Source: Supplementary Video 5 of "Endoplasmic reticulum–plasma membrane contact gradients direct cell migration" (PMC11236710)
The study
The authors use live fluorescence microscopy of human retinal pigment epithelial cells (RPE-1) to study sites where the endoplasmic reticulum (ER) lies close to the plasma membrane (PM), called ER–PM contacts, and what they do in cell migration.

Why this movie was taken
It follows individual contacts over time in a cell migrating on a fibronectin stripe (20 µm wide by the protocol). Cells stably express MAPPER–mVenus (green), an ER-anchored reporter that binds the PM where the two membranes are within about 25 nm, so puncta mark ER–PM contacts, and mTurquoise–CAAX (grey), a PM marker. No treatment is mentioned. Spinning-disk confocal, focused on the bottom of the cell; images every 2 min for 36 min. The movie opens on the whole cell (scale bar 10 µm). It ends on a magnified region at the back of the cell in three stacked panels: MAPPER, CAAX, merge (scale bar 5 µm). The last frame reads 18 min, so the clock may restart for the magnified part; this is unsure.

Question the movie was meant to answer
How do individual ER–PM contacts behave over time, relative to the substrate and to the cell, while the cell migrates?

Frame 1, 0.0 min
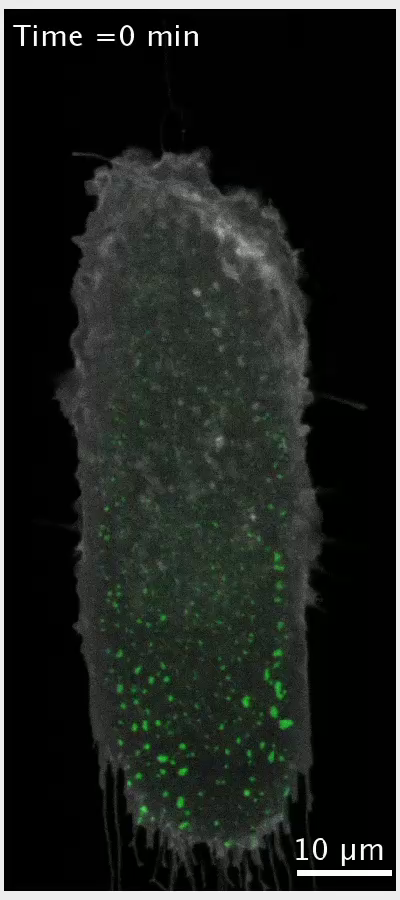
This RPE-1 epithelial cell is confined to a fibronectin stripe, so it moves along a single axis: actin pushes out membrane at the front, adhesions grip the fibronectin, and actomyosin pulls in the rear. Its ER extends through the cytoplasm and in places comes within about 25 nm of the plasma membrane (PM). In other work, tethers such as extended synaptotagmins hold such contacts, which support lipid exchange, calcium entry and access of ER-bound enzymes to PM proteins. MAPPER reports where the two membranes are close enough, not which native tethers are present.

The cell already looks polarised. CAAX shows a ruffled, folded margin at one end and, at the other, a tapered edge trailing thin membrane strands, probably retraction fibres left as the body withdrew. Contacts follow this axis: MAPPER puncta are largest and densest in the rear third, some clustered along one flank, become small and sparse toward mid-cell, and are almost absent beneath the front. CAAX is not similarly enriched at the rear, so extra membrane there does not explain the gradient.

One frame cannot show how the gradient arises. Contacts might stay fixed over the substrate while the cell advances, travel with the cell, or form and dissolve locally; following individual puncta should distinguish these.

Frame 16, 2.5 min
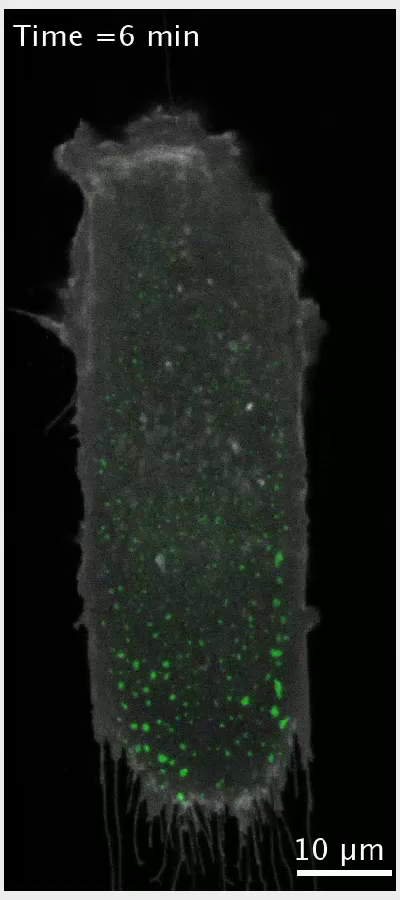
The cell advances while its larger ER–PM contacts stay almost still over the fibronectin. By the movie's clock, front and rear each move about 4 µm in 6 min, yet the biggest rear and flank MAPPER puncta keep their positions and spacing. Relative to the cell, they therefore drift rearward. This favours substrate-fixed contacts over contacts carried along with the cell. Something probably anchors the cortical ER and ventral PM locally, perhaps adhesions or the nearby cortex, but neither is labelled.

The rear edge has now reached the hindmost contacts, and several puncta that lay near it are gone, while those just ahead persist. The ER probably detaches from the PM there as the rear retracts. CAAX-marked strands lengthen behind the withdrawing body, supporting their identity as retraction fibres.

At the front, a thin, ruffling lamella extends, probably by actin polymerisation, and the folded membrane on one shoulder disappears. The newly gained front still has almost no contacts, so large contacts do not form as soon as membrane spreads.

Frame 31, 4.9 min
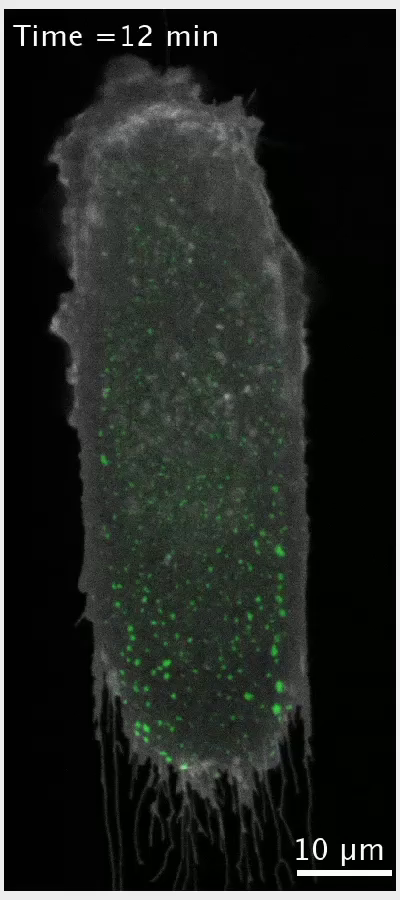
The cell keeps crawling over a set of ER–PM contacts that stay nearly in place, so each contact's position along the cell changes with little movement of the contact itself. The front advances about 5 µm and the rear body about 4 µm in these 6 min, yet a lone contact on the opposite flank near mid-cell and several rear puncta shift by about half a micrometre or less. The largest mid-flank contact creeps forward by a little under 1 µm.

The gradient persists because contacts turn over at its two ends. The rearmost puncta vanish or shrink as the edge reaches them, and some slightly ahead of it also look smaller, so the ER may loosen from the PM before the membrane lifts. Further forward, more small puncta become distinct. The lone contact, barely visible at 6 min, becomes about five times brighter by 12 min in the same place, while MAPPER as a whole hardly changes. This suggests that contacts start small and grow while the cell passes over them; a change of focus would not brighten one contact so selectively.

At the front, ruffles come and go over a curved CAAX-rich ridge, probably folded membrane at the base of the lamella. Only faint MAPPER puncta lie behind it, so the ER there makes few, small contacts.

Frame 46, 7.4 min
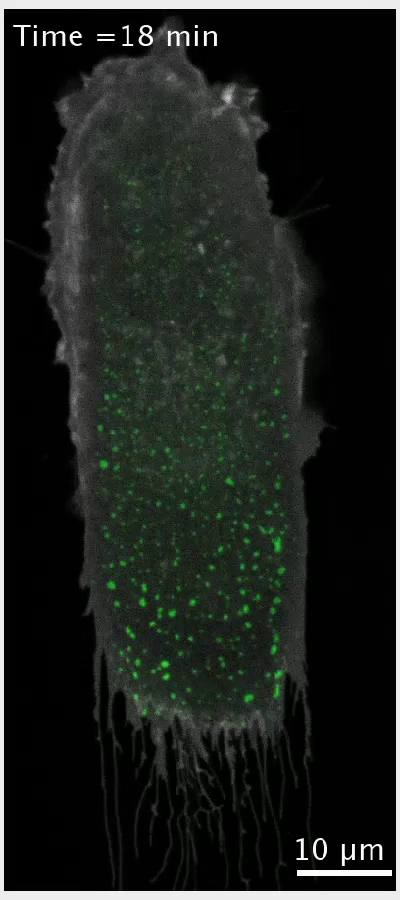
Interior ER–PM contacts stay anchored while another stretch of the cell passes over them, but flank patches beside the retracting rear now slide with it. The rear body withdraws about 4–5 µm, roughly half of it between 14 and 16 min. The large mid-flank contact, the lone one on the opposite flank and the contacts well inside the rear shift by about half a micrometre or less. In contrast, the two big flank patches nearest the rear move forward by about 1–2 µm, so anchoring probably weakens where the margin is pulling in. Contacts that sat deep inside the rear now lie near its edge, and most of those behind them are gone, so arrival of the retracting edge probably separates ER from PM.

Mid-cell now holds more distinct MAPPER puncta, and some puncta near the flanks have enlarged in place, which supports growth of contacts as the cell passes over them. MAPPER dims at 16 min and recovers across the cell at 18 min, so focus probably accounts for part of this.

At the front, the CAAX-rich fold clears from one shoulder and persists along the other flank, while the leading margin protrudes and ruffles. The contacts behind it remain small, so new membrane still acquires large contacts only slowly.

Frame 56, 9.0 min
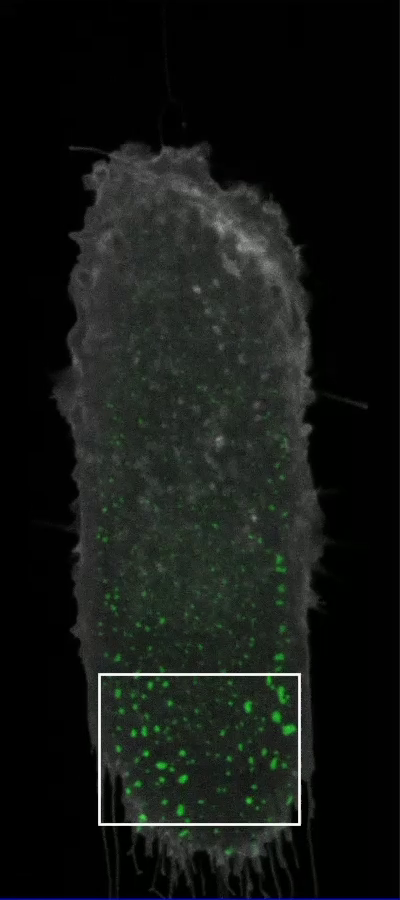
The cell has not moved backward, and its contacts have not suddenly changed. The movie has returned to its start, since the whole cell, front and rear about 12 µm behind their 18 min positions, looks as it did at time 0, with the folded CAAX-rich membrane back on the front shoulder and the retraction fibres short again. The moment is held still to mark the rear region to be magnified, so no new time passes.

The return does allow a direct comparison across 18 min. A large contact near the flank cluster, close to the rear edge at 18 min, matches one already present here, displaced by about half a micrometre, though it now sits deep inside the cell. This supports anchoring over the substrate for the whole sequence.

Most contacts behind it here were gone by 18 min. At least one big patch of the flank cluster escaped that fate by moving forward with the margin. All of these fall in or near the lower part of the marked region, so the magnified view should show whether contacts shrink beforehand, vanish as the edge arrives or are pulled along.

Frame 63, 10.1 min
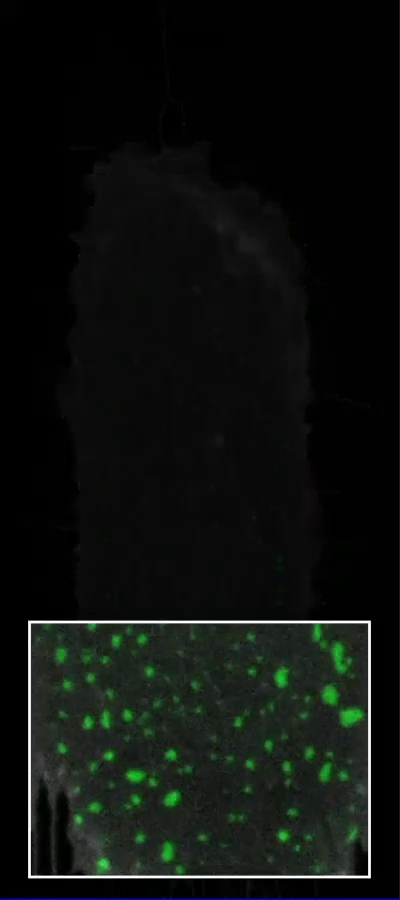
The cell and its ER–PM contacts do not change here: the same moment is enlarged while the rest of the cell is faded out, so neither the apparent growth of the puncta nor the dimming of the front is biological.

The closer view shows that rear contacts differ widely in size, from specks near the resolution limit to patches roughly 1 µm across. Small and large contacts lie side by side, so position along the cell cannot be the only thing setting size; age or local anchoring probably matters too. Some flank contacts are elongated or lobed, perhaps because neighbouring contacts expanded or merged. CAAX shows no matching patches, so MAPPER puncta are not simply spots of extra membrane.

At one rear corner, membrane has already withdrawn between strands, yet MAPPER puncta persist within a micrometre or two of the gaps. If contacts do loosen ahead of the edge, they probably do so only close to it.

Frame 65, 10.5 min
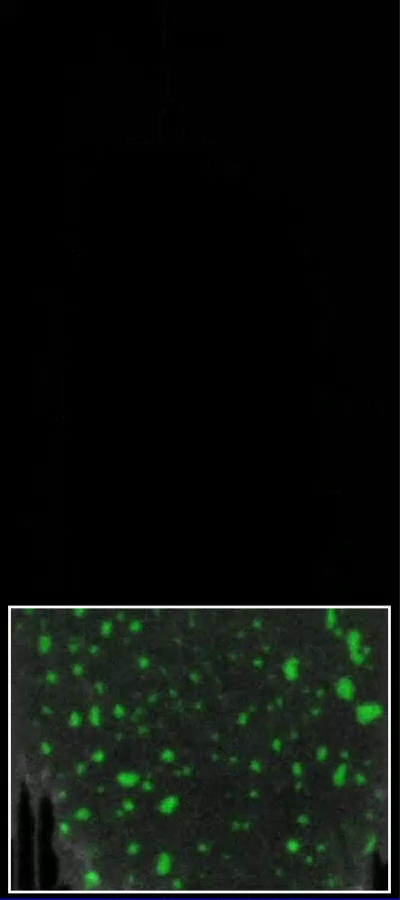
The cell and its ER–PM contacts are unchanged: the same moment is still being enlarged, and every MAPPER punctum keeps its shape and relative position as the spacing widens in proportion. No time has passed for the cell, so this pattern is the starting point for following individual contacts.

One detail is clearer at the rear corner where the membrane has withdrawn between strands. CAAX is brighter in a band beside these gaps, probably because the PM folds or thickens at the edge as the rear pulls in. Several MAPPER puncta lie in or beside this band, including a fairly large one, so the ER can stay close to the PM even next to a margin that has already begun to retract. That fits loss of contacts only when the edge is very near, but a still moment cannot show whether these contacts are already shrinking.

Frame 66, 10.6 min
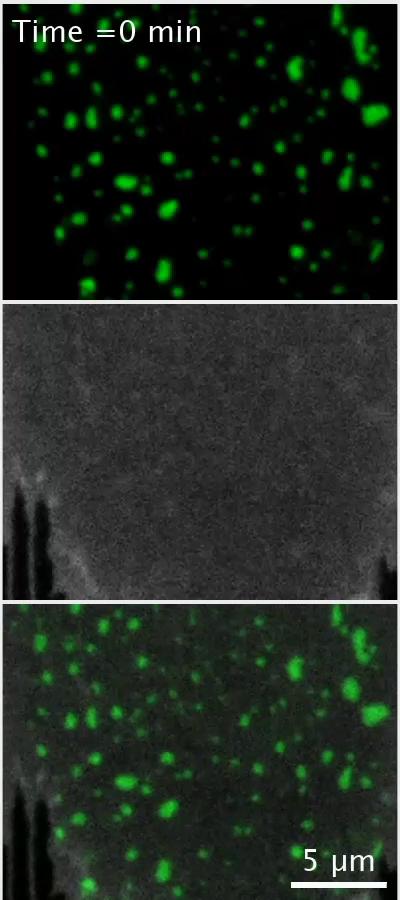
The cell has not moved on: its rear is shown at time 0, with every contact in the same place. The restarted clock supports the earlier reading that the movie returned to its start, so this view should follow the rear through the same migration again.

With the channels separated, CAAX is fairly even beneath the rear and brighter only beside the gaps at the corners, while MAPPER is confined to discrete puncta. The PM is therefore continuous, and the ER approaches it closely only at scattered patches.

The membrane strands between the gaps carry CAAX but no visible MAPPER, although one punctum lies within about 1 µm of a gap. The ER has probably been left out of these retraction fibres or withdrawn with the cell body, so PM can remain on the substrate without contacts. Whether the ER detaches before or during retraction needs the next time points.

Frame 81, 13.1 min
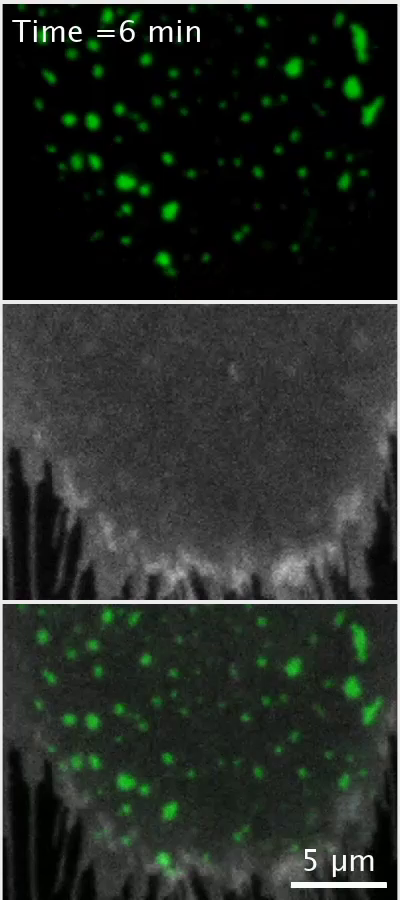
The retracting rear dismantles ER–PM contacts near its edge, while those further inside stay fixed over the fibronectin. As the rear margin pulls in, CAAX brightens into an irregular band along it, probably membrane folding as the cortex contracts, and more retraction fibres form without visible MAPPER. The large interior contacts shift by only about 0.2 µm in 6 min, whereas the flank patches narrow and change shape in place.

Contacts need not wait for the edge to arrive. A fairly large one at the rear, on the side with the flank cluster, is already much smaller at 4 min, when the margin still lies a micrometre or two behind it, and is only faint at 6 min. This supports the ER loosening before the membrane lifts, since nearby interior contacts stay bright and focus alone would not explain it. Timing varies, however: one bright contact survives inside the CAAX-rich band, displaced forward by about 0.5 µm, perhaps because the contracting rear drags it or its hind part dissolves first.

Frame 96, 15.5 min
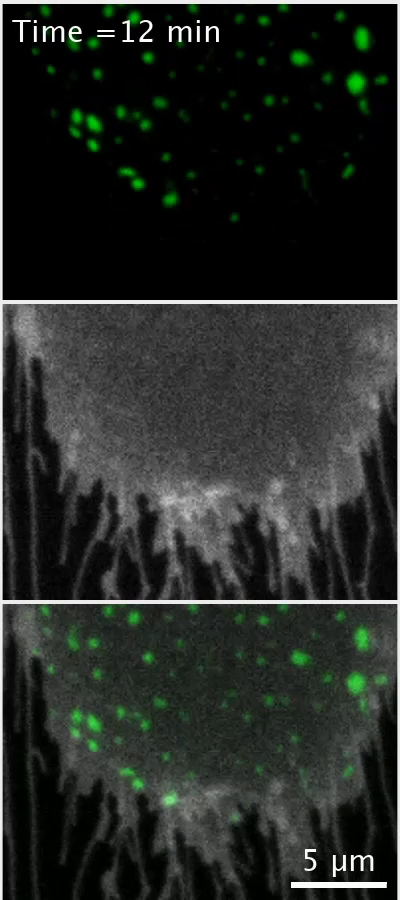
The rear keeps retracting, and ER–PM contacts beside it shrink, split or are pulled forward while interior ones stay anchored. The body margin withdraws about 4 µm in 6 min, leaving ragged CAAX-positive membrane that breaks into longer retraction fibres, almost devoid of MAPPER.

The bright contact that had survived in the CAAX-rich band splits into smaller puncta at 8 min, is faint at 10 min and gone by 12 min, so the ER probably loosens there piece by piece. The next large contacts forward also shrink as the margin nears. One small contact near the middle of the rear behaves differently: it moves forward by only about 1 µm, less than the margin does, and by 12 min it lies on membrane left just over a micrometre behind the CAAX-rich band. ER–PM contact can therefore briefly outlast the passing of the body.

Anchoring also gives way locally. In the rear group on the side away from the large flank patches, the hindmost pair shifts forward by about 1–1.5 µm, while the pair just ahead barely moves. Contracting cortex probably drags contacts whose hold on the substrate is weakening. Along the flank with the large patches, one elongated patch fades near the withdrawing side margin, while its neighbour dims by 10 min but regains its size and brightness by 12 min, so uniform dimming cannot explain the losses.

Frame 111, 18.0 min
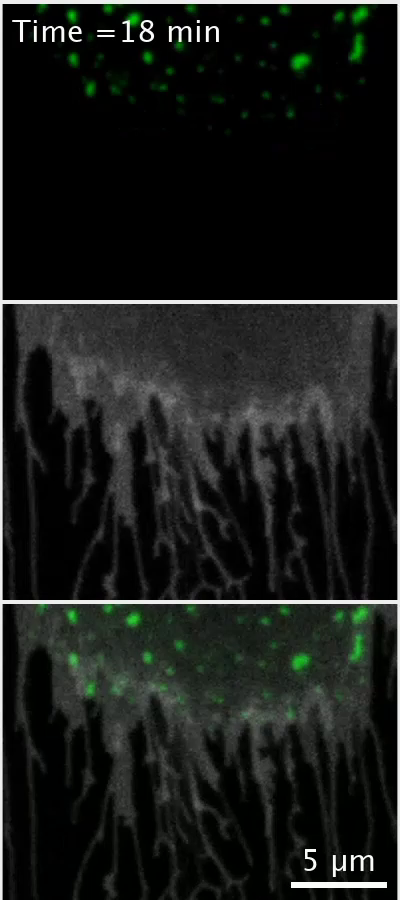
The rear keeps retracting, fastest between 14 and 16 min, and it now drags flank contacts forward, losing some of them, while interior contacts hold. The margin withdraws roughly 4–5 µm in 6 min, leaving long, branched retraction fibres that are almost free of MAPPER. One small contact is left behind on this membrane: at 14 min it has not moved and lies about 2 µm behind the CAAX-rich band, and by 16 min it is gone. The ER can thus stay on substrate-bound membrane for a few minutes after the body has passed. Meanwhile the large interior contact near the flank patches, and a smaller one across the rear, shift by about 0.2 µm or less.

Other contacts nearest the edge go as it reaches them: the hindmost bright one moves forward, breaks into small puncta and is faint or gone by 16 min. The big flank patches, steady earlier, slide forward by about 1–2 µm, and the hinder one stretches along the cell axis. The opposite flank group also advances and thins to fewer puncta. Contracting cortex probably pulls on them once nearby substrate anchorage weakens.

Thus contacts stay fixed for most of their observed life, and near the retracting margin they are pulled forward, fragmented, dissolved or, rarely, left behind. MAPPER dims at 16 min and partly recovers, but focus cannot explain these displacements.

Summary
An RPE-1 cell crawls along fibronectin by protruding its front and retracting its rear, while its ER stays close to the ventral PM at scattered contacts. From 0 to 18 min on the movie clock, front and rear both advance about 12 µm, yet most contacts that can be followed throughout move by about half a micrometre or less. A few flank contacts creep 1–2 µm forward. Relative to the cell, contacts therefore pass rearward.

The front gains membrane with few, small contacts. Nearer mid-cell, some contacts grow in place: one flank contact, not distinct before 6 min, is about five times brighter by 12 min. The rear keeps the largest contacts because the retracting edge removes its hindmost ones while the cell moves over others.

The magnified view replays the same 18 min. At 4–6 min one rear contact fades ahead of the margin; at 8–12 min another splits and disappears; at 14–18 min flank patches are pulled forward. The retraction fibres are nearly free of MAPPER, but one small contact stays on membrane behind the margin at 12–14 min before it goes. Actomyosin probably drives this retraction, but it is unlabelled.

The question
Individual contacts stay nearly fixed relative to the substrate, and so move rearward relative to the advancing cell until the retracting rear reaches them. There they shrink, split, disappear, are dragged forward or are briefly left behind. The movie answers this clearly for large contacts. One large contact shifts by about half a micrometre between 0 and 18 min while the rear advances about 12 µm, and the magnified 6 to 18 min frames show losses at the rear.

The answer is partial for birth and growth, because most small puncta cannot be followed confidently at 2 min intervals; the lone flank contact is the clearest case. One cell cannot show how general this is, nor what anchors the contacts. In migrating Caco-2 cells, ventral MAPPER foci also stay still over the substrate, and the ER tether VAPA anchors them to focal adhesions [PMC10917420], so adhesions are a plausible anchor here.

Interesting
First, some contacts shrink while the margin is still a micrometre or two behind them, yet one outlasts its passing. Loss is therefore not simply set by distance from the edge. Local contraction, lipid or calcium changes might loosen tethers. I am moderately sure, since nearby contacts stay bright. Faster TIRF imaging of a general ER marker, an endogenously tagged tether and myosin would test the order; local ROCK inhibition would test contraction.

Second, big flank patches stay anchored, then slide forward 1–2 µm, and one stretches. They may remain tied to a contracting cortex after losing substrate anchorage. The sliding is clear; the mechanism is a guess. In other cells, contacts arrive at focal adhesions shortly before these disassemble [PMC10917420]. Paxillin and actin could be imaged together here, and adhesion disassembly, VAPA or myosin activity altered.

Third, neighbouring contacts differ greatly in size, and some enlarge in place. Size may reflect age as well as position. Selective brightening of single contacts argues against focus alone, but MAPPER itself can enlarge contacts [PMC8995094]. Tracking endogenous tethers from birth, including in stationary cells, would separate age from position.

